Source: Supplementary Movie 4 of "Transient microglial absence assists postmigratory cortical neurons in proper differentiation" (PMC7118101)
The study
The authors examine where microglia are and how they move in the wall of the embryonic mouse cerebral cortex, what guides them, and how contact with microglia affects young neurons of the cortical plate.

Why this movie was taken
Most of the live imaging used cultured brain slices, so the authors set up two-photon imaging of embryos still in the uterus of an anaesthetised mother, to check whether behaviour in slices reflects that in the living animal. This is an E14 CX3CR1-GFP embryo with no other treatment. Green is GFP, which in this line marks both microglia and perivascular macrophages; nothing else is labelled. Image stacks with a 2 µm step covering the whole cortical plate were converted to a Z-stack image. There is one panel, 19 frames, one every 5 min for 90 min; the clock appears to read h:min (00:00 to 01:30). Scale bar 50 µm. The frames shown carry no labels for tissue layers or orientation.

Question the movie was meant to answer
Do microglia in the cortical plate of an intact embryo change position over 90 min, and if so, how and in which direction?

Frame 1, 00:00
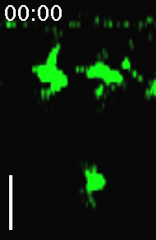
Microglia are immune cells that arise from yolk-sac progenitors and colonise the brain while the cortex is still being built. At E14, newborn neurons are settling into the cortical plate beneath the meninges, and microglia crawl among them, extending processes that sample the tissue and can lead the cell body through it. In brain slices, cortical-plate microglia tend to move toward the meninges, one source of the attractant CXCL12; the subventricular zone is another (PMC8732885). Here the maternal circulation and the embryo's own vessels remain intact, so the movie tests whether microglia change position without the injury of slicing.

At the start, GFP marks a sparse population: two large cells side by side, a third cut off by the field edge, and another about 100 µm away across dark, unlabelled tissue that is presumably full of neurons. One of the paired cells extends a stout process, its neighbour is elongated at right angles to that process, and the isolated cell is compact with short, thin processes, so all may be actively probing. The row of puncta about 45 µm beyond the pair probably marks the pial side, which would make the isolated cell the deepest. Even single puncta are stretched along this presumed depth axis, as two-photon depth blur would do, so short fringes along it need not be processes. GFP alone cannot exclude perivascular macrophages, and one time point cannot show which cells are migrating.

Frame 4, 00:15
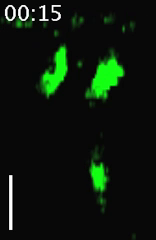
The microglia remodel their processes while their cell bodies stay nearly in place, as if sampling the tissue without committing to a direction. Over the first 10 min, one of the paired cells withdraws its stout pial-facing process almost completely while keeping two other arms, so that process was not yet a stable leading one. The isolated cell rounds up as its thin processes shrink. Such turnover probably reflects local actin assembly and disassembly, which can precede a choice of path.

By 00:15 both paired cells lie obliquely, and the isolated cell is narrow with fine processes at both ends along the presumed pial–ventricular axis. These shapes appear together in one 5-min step, just as the edge cell and the GFP fragments around the pair vanish, so embryo movement or a shifted imaging volume may contribute; repolarisation is not proven. The isolated cell body lies only about 5 µm nearer the pair, too little to establish migration.

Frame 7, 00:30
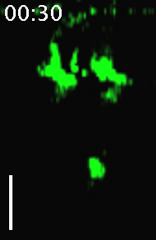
The isolated microglia makes a brief extend-and-gather move, while the paired cells keep reshaping; none has yet clearly moved through the cortical plate. Between 00:20 and 00:25 the isolated cell lengthens to nearly 30 µm, its front reaching about 7 µm toward the presumed pial side while its rear holds its depth. By 00:30 the rear has come up by about 11 µm, leaving a compact cell without its fine end processes, so its bipolar shape was not a lasting polarity. Actin-driven protrusion followed by rear contraction could do this. However, its body lies only about 8 µm closer to the pial side than at 00:15, the paired cells sit roughly 3–5 µm closer and the puncta row shifts too, so tissue movement may explain much of the gain. The cell's smaller profile may also mean that part of it left the imaged volume.

The oblique form of the paired cells gives way after 00:20. One regrows a narrow pial-facing process, which lasts through 00:30 as a blunt arm spreads toward its neighbour. The neighbour goes from a smooth spindle to a lobed body, then sends an arm obliquely away from the pair. Protrusion and retraction at different edges would let each cell test several paths before its body commits. The GFP fragments now between the pair could be processes or parts of another cell.

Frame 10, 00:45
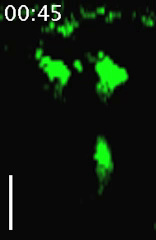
The isolated microglia now seems to be advancing toward the presumed pial side. From 00:30 to 00:40 its front extends about 11 µm while its rear holds its place. By 00:45 the front reaches further and the bright body lies about 11 µm nearer the pial side than at 00:30, trailing a dim, tapering tail. Front extension followed by body movement fits crawling, probably with actin-driven protrusion ahead and actomyosin contraction behind. The paired cells stay at nearly the same depth and the puncta row does not shift to match, so whole-tissue drift is a poor explanation this time. The cell's growing profile may partly reflect more of it entering the imaged volume, and one advance does not prove persistent migration.

The paired cells still probe in place. One withdraws its pial-facing process between 00:35 and 00:45, while its neighbour's fine spikes become two pointed arms by 00:40, then give way to a broad body. Neither commits to those processes.

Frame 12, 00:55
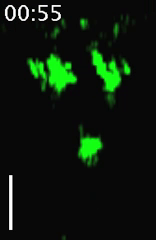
The isolated microglia now brings up its rear, completing the crawling step that began with front extension. From 00:45 to 00:50 its front and body hold their depth while the trailing tail shortens by about 13 µm. By 00:55 the tail is almost gone and the compact body lies about 7 µm nearer the presumed pial side and 12 µm sideways, with a new thin process pointing pialward. Actomyosin contraction and release of rear adhesions probably drive this retraction, while the thin process may be testing the next path. The sideways turn suggests the cell is not following a straight pialward track.

The paired cells barely change until 00:50, then remodel sharply: one spreads an arm toward its neighbour, whose broad body becomes a forked shape with a long pialward arm. Both stay at nearly the same depth. The puncta row fades in that same step, so a shifted imaging volume may exaggerate these changes and the isolated cell's sideways displacement.

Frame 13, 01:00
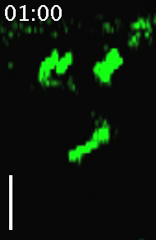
The isolated microglia switches from compact to strongly polarised, starting a second extension phase after it gathered in its rear. Within 5 min it becomes an oblique cell about 45 µm long, with a bulky, finely fringed end facing the presumed pial side and a narrow arm trailing deeper. The bulky end sits roughly 12 µm pialward of the former body, but the arm also reaches about 9 µm beyond the old outline on the opposite side, so the cell's midpoint has hardly advanced. Actin-driven protrusion is probably moving cytoplasm into the new front while the other end stays anchored. The thin pialward process at 00:55 did not become this front, which formed on the other flank, so that process was probably exploratory.

The paired cells lose their previous arms: one becomes a split, arched form, and its neighbour's fork becomes an oblique body. Both lie about 6–8 µm nearer the pial side, while new GFP fragments appear there, so embryo movement or a shifted volume could contribute to these changes.

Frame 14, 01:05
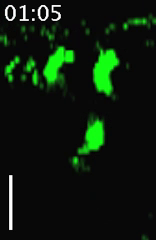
The isolated microglia now gathers its cytoplasm into the pial-facing end it extended by 01:00, repeating the extend-then-collect sequence seen from 00:30 to 00:55. The bulky end swells into a compact body about 28 µm long, while the deep arm shrinks to a short stub with a separate GFP spot near the old arm tip, probably a thin tail still attached there. The bright front edge holds its depth, so most of the cell's mass moves pialward, by roughly 6 µm, without new ground being gained. Actomyosin contraction at the rear would explain this, and the faint fringe ahead may be fresh probing.

Of the paired cells, one consolidates its arched form into an oblique body with a small adjoining piece. Its neighbour broadens about 11 µm deeper while its pial edge stays put, so its extension, rather than the isolated cell's advance, narrows the gap between them. New fragments beside the pair could reflect another cell or a shifted imaging volume.

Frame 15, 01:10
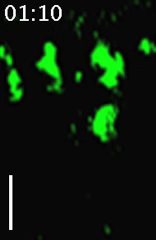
The isolated microglia makes a new advance toward the presumed pial side, moving its front and body together after gathering its cytoplasm at 01:05. Its front and the centre of its body both gain about 14–15 µm, with a sideways displacement of roughly 9 µm. The deep stub is gone and the rear edge has followed, as expected if rear adhesions released and actomyosin contraction carried the body forward. One flank is now broken into dimmer strands, possibly thin folds or ruffles.

The paired cells remodel again: one becomes three-pointed with a tapering deep tail, and its neighbour splits into several blunt lobes. That neighbour also sits about 5–7 µm nearer the pial side, but the other paired cell's centre holds its depth, so tissue movement probably explains at most half of the isolated cell's advance. The gap between it and the neighbour still narrows from about 23 to 15 µm, this time because the isolated cell approaches. The changed surrounding fragments suggest that the imaged volume also shifted.

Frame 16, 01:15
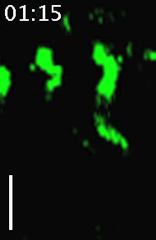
The isolated microglia loses much of the advance it made at 01:10, so that step now looks more like a transient excursion, exaggerated by tissue movement or a shifted volume, than secured migration. Its compact body becomes a thin, oblique band roughly 36 µm long, with its centre about 12 µm deeper and its deep end about 7 µm beyond the old rear edge. The cell has probably redistributed cytoplasm into an arm extending away from the presumed pial side. One paired cell's pial end and a fragment at its neighbour's field edge also lie about 5–8 µm deeper, but a cell at the other edge lies about 4 µm shallower, so uniform drift can explain only part of the retreat. The cell also shows much less bright area, so part of it may have left the imaged volume.

The paired neighbour merges its lobes into a curved body whose deep edge extends about 10 µm while its pial end hardly moves. Faint strands from the two facing edges now partly fill the gap to the isolated cell; they may be fine processes or depth blur, and contact is unproven. The other paired cell loses its side arm and becomes a bulky body with a bent deep process.

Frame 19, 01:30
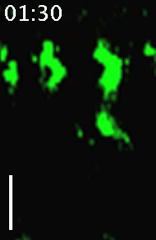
The isolated microglia gathers its cytoplasm back into the end facing the presumed pial side and keeps a thin oblique tail behind it. This polarity fits a crawling cell pushed forward by rear contraction, though the force is inferred. Its bright body ends about 10 µm nearer the pial side than at 01:15 and its tail tip about 6 µm nearer, while the other cells shift by roughly 2–6 µm, so tissue drift explains part of the gain.

Both this cell and one paired cell thin out again at 01:25, then recover fuller shapes close to those of 01:20. Such synchronous reversals suggest a shifting imaged volume rather than two cells changing shape together.

By 01:30 the gap between the isolated cell and the paired cell above it narrows from about 18 to 12 µm, and their faint fringes almost meet, but contact is unproven. Over 90 min, the isolated cell's centre approaches the pair from about 100 to 55 µm, so at least one microglia appears to move pialward, intermittently, in the intact embryo. The pair largely reshapes in place.

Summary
Microglia crawl through the embryonic cortex by extending protrusions, then drawing the cell body and rear after them; actin assembly and actomyosin contraction probably drive this, and microglia need myosin II activity to take elongated shapes (PMC8267657). In this E14 embryo, the GFP cells reshape within single 5-min intervals. The isolated cell makes a small extend-and-gather move by 00:30, partly explicable by tissue movement. It extends toward the presumed pial side by 00:40, moves its body by 00:45 and brings in its rear by 00:55. It elongates again at 01:00, compacts at 01:05 and jumps pialward at 01:10, but loses most of that jump by 01:15. By 01:30 it has regained part of it, with a trailing tail. The net shift is about 50 µm over 90 min, roughly 40–45 µm relative to the paired cells, mostly between 00:30 and 01:10. The paired cells repeatedly form and lose arms but shift only about 4–8 µm overall. Embryo movement or a changing imaged volume probably exaggerates some steps, including the jump at 01:10 and retreat at 01:15.

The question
Partly answered. At least one GFP cell changes position in the intact embryo: between 00:00 and 01:30 its centre moves about 50 µm toward the presumed pial side, far more than the paired cells, so whole-tissue drift cannot explain it. The frames at 00:30, 00:45, 00:55, 01:00 and 01:10 show how: intermittent extension and collection, with some sideways displacement. The paired cells mostly remodel in place, so movement is not uniform. The direction and pace, tens of micrometres per hour, resemble those of cells heading for the meninges in the companion slice movie. Direction rests on reading the puncta row as the pial side, and GFP does not separate microglia from perivascular macrophages. One embryo and one clearly displaced cell cannot establish a population-wide direction or an attractant, or test agreement with slices statistically.

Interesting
The isolated cell makes no net advance after 01:10, close to a paired cell that extends deeper. Contact or short-range signals might restrain it, but a normal pause is equally possible; confidence is low. Longer two-colour imaging, with laser removal of the neighbour, would test this.

The isolated cell's thin pialward process at 00:55 does not become the front seen at 01:00. Protrusions may compete before one guides the body. Confidence is low to moderate because the volume may shift. Faster imaging with an actin reporter and a fixed tissue reference could follow each protrusion, and local actin or myosin inhibition could test its role.

One cell travels while the pair remodels in place. In slices, cortical-plate microglia gather in the marginal zone (PMC8732885), so the pair may already be near the end of its route; it may also differ in identity or vessel attachment. The difference in displacement is fairly secure, its cause unknown. Vessel and layer labelling during imaging, then P2RY12 and CD206 staining of the same cells, would help separate these possibilities.

